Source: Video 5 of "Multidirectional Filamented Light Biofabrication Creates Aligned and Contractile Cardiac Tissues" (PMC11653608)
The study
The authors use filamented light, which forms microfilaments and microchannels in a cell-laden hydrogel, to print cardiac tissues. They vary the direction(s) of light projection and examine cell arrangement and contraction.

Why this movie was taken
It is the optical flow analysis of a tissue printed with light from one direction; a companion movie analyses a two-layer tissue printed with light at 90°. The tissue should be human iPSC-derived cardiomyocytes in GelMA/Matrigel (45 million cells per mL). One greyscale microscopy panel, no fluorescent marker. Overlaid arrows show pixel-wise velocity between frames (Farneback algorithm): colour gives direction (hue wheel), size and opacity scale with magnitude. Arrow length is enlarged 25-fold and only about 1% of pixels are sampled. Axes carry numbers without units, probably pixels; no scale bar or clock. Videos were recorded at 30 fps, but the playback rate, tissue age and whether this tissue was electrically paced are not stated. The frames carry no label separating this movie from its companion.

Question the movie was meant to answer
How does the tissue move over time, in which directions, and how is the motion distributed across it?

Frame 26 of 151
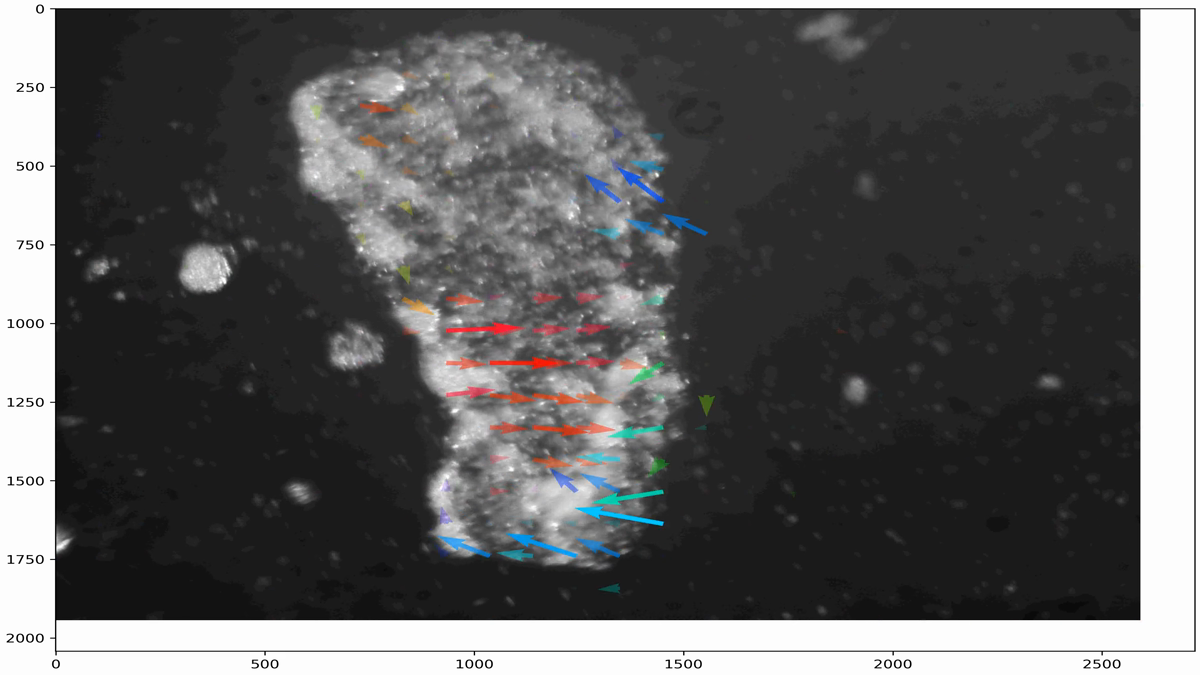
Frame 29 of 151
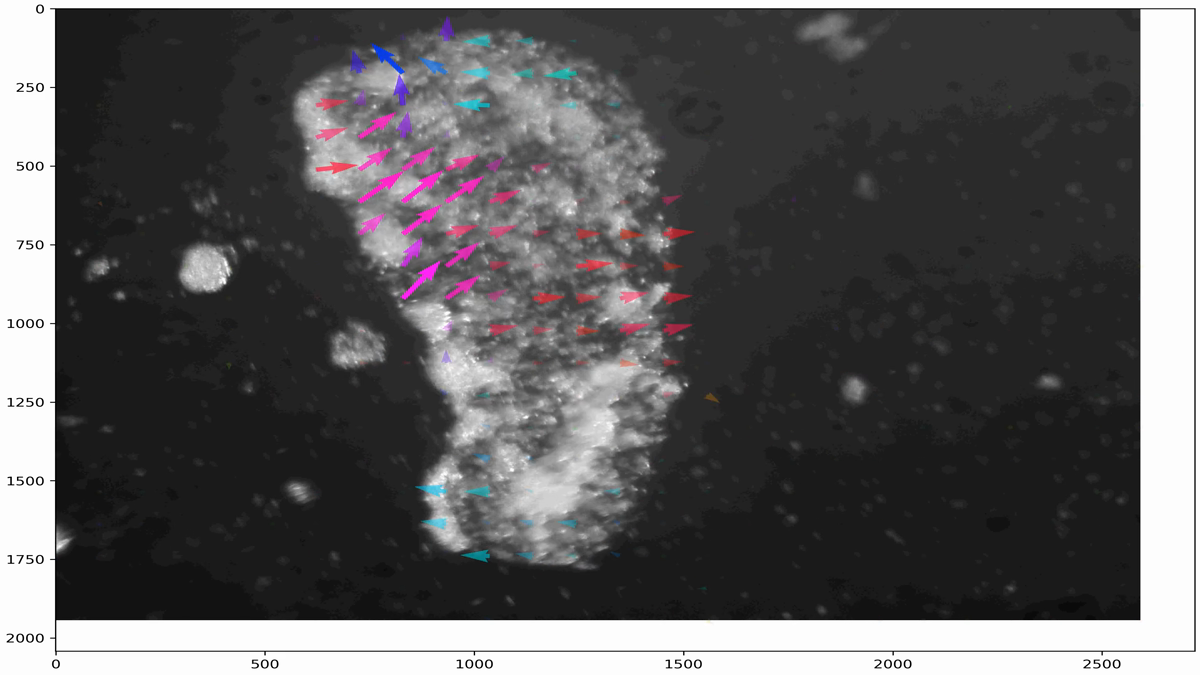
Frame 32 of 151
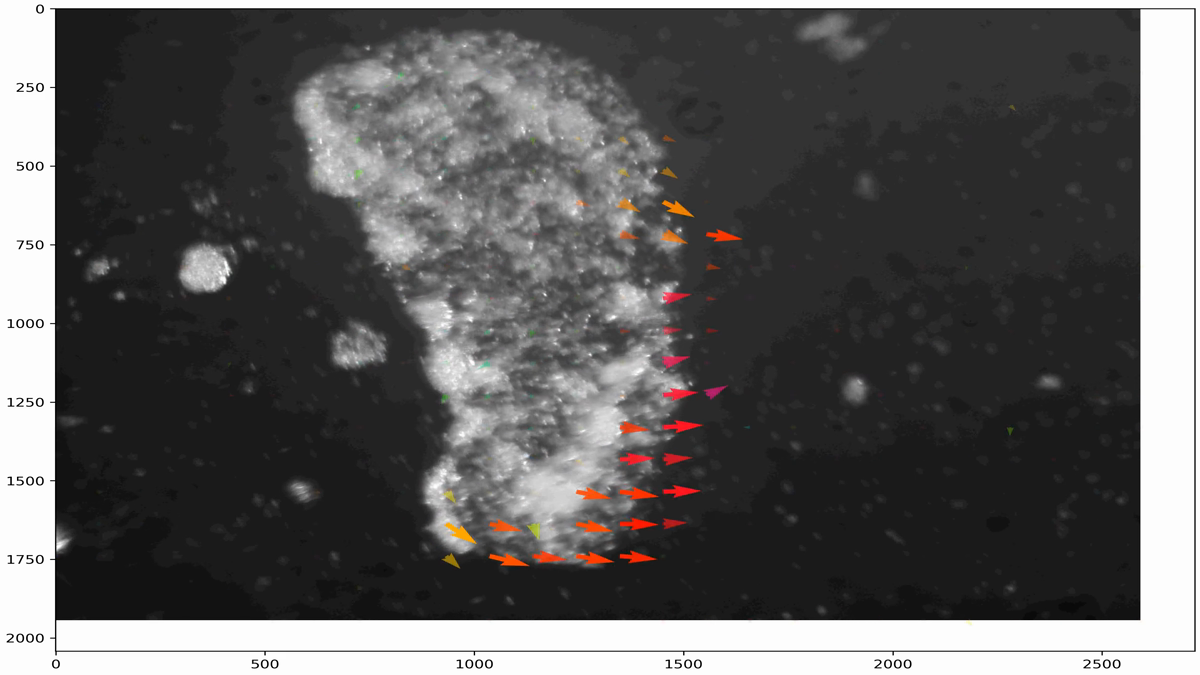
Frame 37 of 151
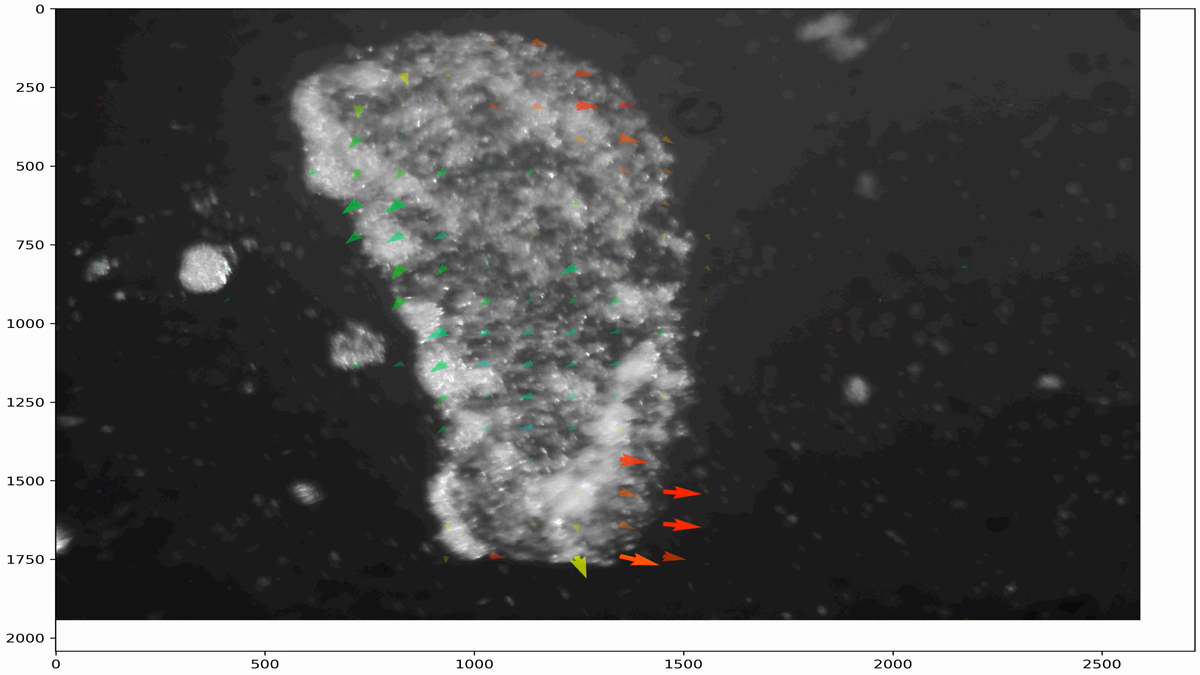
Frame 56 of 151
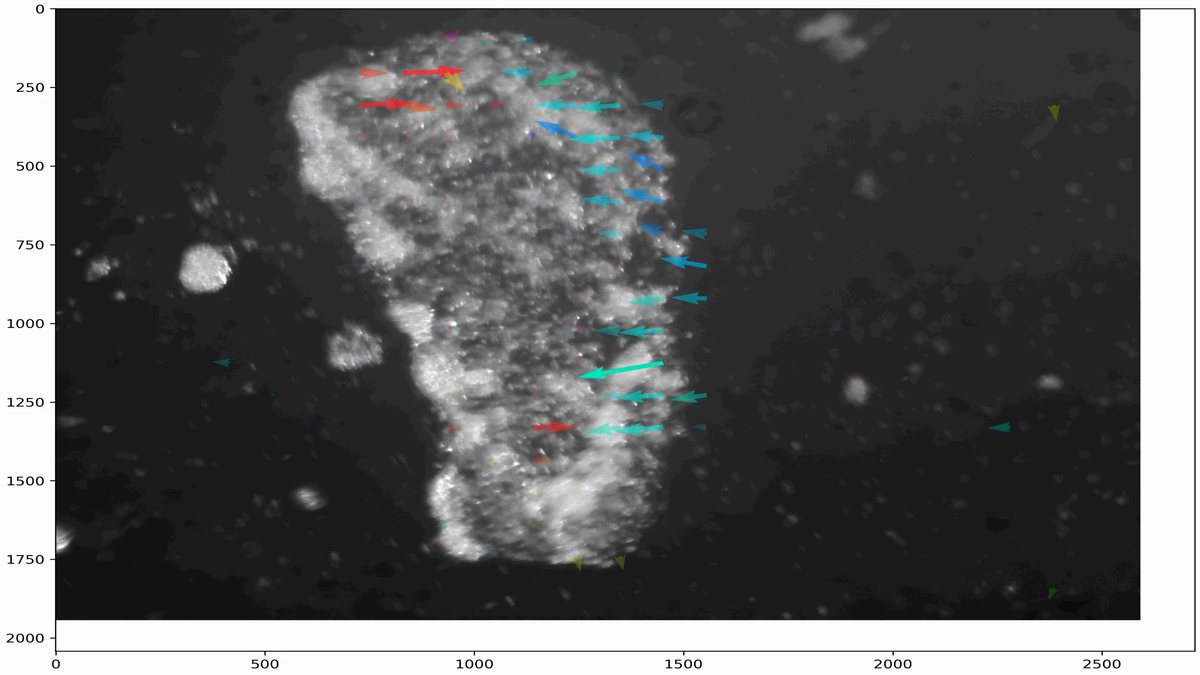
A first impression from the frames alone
Each beat bends the tissue through two opposite rotations on either side of a crosswise-moving middle. At 59, 91 and 125 the middle moves toward the far side while the narrow end and crown move toward the near side. The flanks partly close these loops. The near margin at the notch moves toward the broad end. Weak arrows at or just beyond the far margin below mid-length point toward the narrow end (26, 59, 91, 125), and the far shoulder moves toward the crown (59, 91). This fits a bow with its convex side on the far flank, so that flank may be stretched lengthwise while the tissue contracts. The notes mention bending and shear but not this paired rotation or far-flank stretching. Uneven force across the width, one-sided attachment or tilt out of the focal plane could cause it (inference). A tissue assumed to shorten along printed filaments would then have part of its output spent on bending.

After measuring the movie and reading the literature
A "directional" printed heart tissue bows every beat
In the one printed human heart tissue measured, described as contracting in one direction, all 24 beats bowed it sideways, with its middle moving opposite to its two ends, while it narrowed by about 5% and one long side appeared to stretch in the flat image.

Untested first: no side view excludes tilt, filament direction and force are unknown for this tissue, no second one-direction tissue exists among the movies, and the twisting control tracked too poorly to use. Everything below concerns one tissue.

The paper calls this tissue's beat "directional". The arrow movie suggested that the middle moves one way while both ends move the other. Sparse, enlarged arrows cannot settle that, but Video S3 is an arrow-free recording of the same tissue, so I measured motion there.

The observation holds. In 24 of 24 beats the tissue bows in the same direction, by 10.6±2.5 px, about 30 µm, against a null of -0.2±0.3. The lower part turns clockwise in 24 of 24 (+4.9±0.6°) and the far half of the broad end anticlockwise in 24 of 24 (-1.8±0.7°). The swirls are where the reader put them, but unequal: the upper is weaker, later and nearly absent in the near half. Two flow methods agree well crosswise and only moderately lengthwise (r=0.87 and 0.61).

The far flank lengthens in projection: +1.7±0.3% overall and 4-8% in its middle, while its ends shorten. The near flank shortens little and unevenly. Width falls 4-7% in every row band, while length changes by +0.4%. The bow therefore sits on top of strong crosswise narrowing.

Some measurements cut against a simple far-side bulge. At peak the far mid-edge moves inward and lies outside its rest position only in early relaxation. One outline method showed an almost still crown edge; a better one showed it moving with the texture. Texture also changes at peak, so some tilt is likely.

The cause is untested. Shape, uneven alignment from light attenuation, timing and adhesion remain open. Far-flank lengthening could follow from near-incompressible material being squeezed crosswise. That bending wastes output is speculation.

Fig 5B shows one late instant with middle and crown moving oppositely; it resembles frame 62, when the narrow end has almost stopped, whereas a few frames earlier that end moves strongly the other way. The parts of the text I read, and word searches of the rest, give no bending, curl or flank strain, but they do state that attenuation gives anisotropic contraction and that one-direction tissues contract less symmetrically.

Bending of an unevenly contracting free tissue is mechanically ordinary. What remains new is a measured caution for this tissue: one flow frame understates its beat, and a single linear strain summarises it poorly.

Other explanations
1. Tilt or roll out of the focal plane: about 40% as a contributor, 15% as the main cause; not excluded. For: residual after warping is about 30% of the difference, and bright patterns at the narrow end change shape. Against: outlines translate with the texture and both narrow-end edges move the same way.
2. Optical-flow, sampling or arrow-scaling artefact: under 3% for the crosswise bow, about 15% for the size of the far-flank lengthening, because lengthwise agreement is only r=0.61.
3. Partial attachment: about 25%; untested. No fixed patch was identified.
4. Uneven activation timing: about 30% as a contributor. For: lower turn peaks before the upper. Against: the bow (10.5, 8.0 px) persists while narrowing fades (-3.9, -2.0%) at 10-12 frames.
5. Whole-body rotation or drift: under 3%. A small whole-tissue turn exists (-0.5±0.4°) but cannot give opposite turns, and rotations return to near zero by 20 frames.

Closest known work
PMC11653608 (source, opened): nearest. It plots opposing arrows for this tissue and says attenuation makes contraction anisotropic and one-direction tissues less symmetric. Left as new: the measured bow, the paired turns (24 of 24 beats), the far-flank lengthening and the near-zero lengthwise shortening.
PMC10643565 (opened, passages only): label-free contractility of cardiomyocyte clusters from several angles and focal planes. Same worry about single-plane views; different sample; no bow or curl in the passages read.
Abstracts only, so leads rather than tests: PMC6895104 (digital image correlation of beating cardiomyocyte tissue), PMC8828044 (asymmetrically paced engineered heart tissue), PMC6004416 (contraction angle on microthreads).

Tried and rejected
A first silhouette method (fixed threshold) gave an almost still far crown edge (-1.8 px) against -10 px in texture; a half-maximum edge then gave -11 to -13 px at the widest crown rows but -4.6 and -5.5 px in the rows above and below. I favour the second, but the first counts against a purely in-plane crown motion. One half-maximum row (near side, 280-320, sd 18) was unstable and unused; a check crashed at its last row. The twisting control was inconclusive. Uniform near-flank shortening was rejected: two segments lengthened, and the next strip inward lengthened overall by 0.9%. One far-side inner strip was noisy (-0.5±4.1% in one segment).

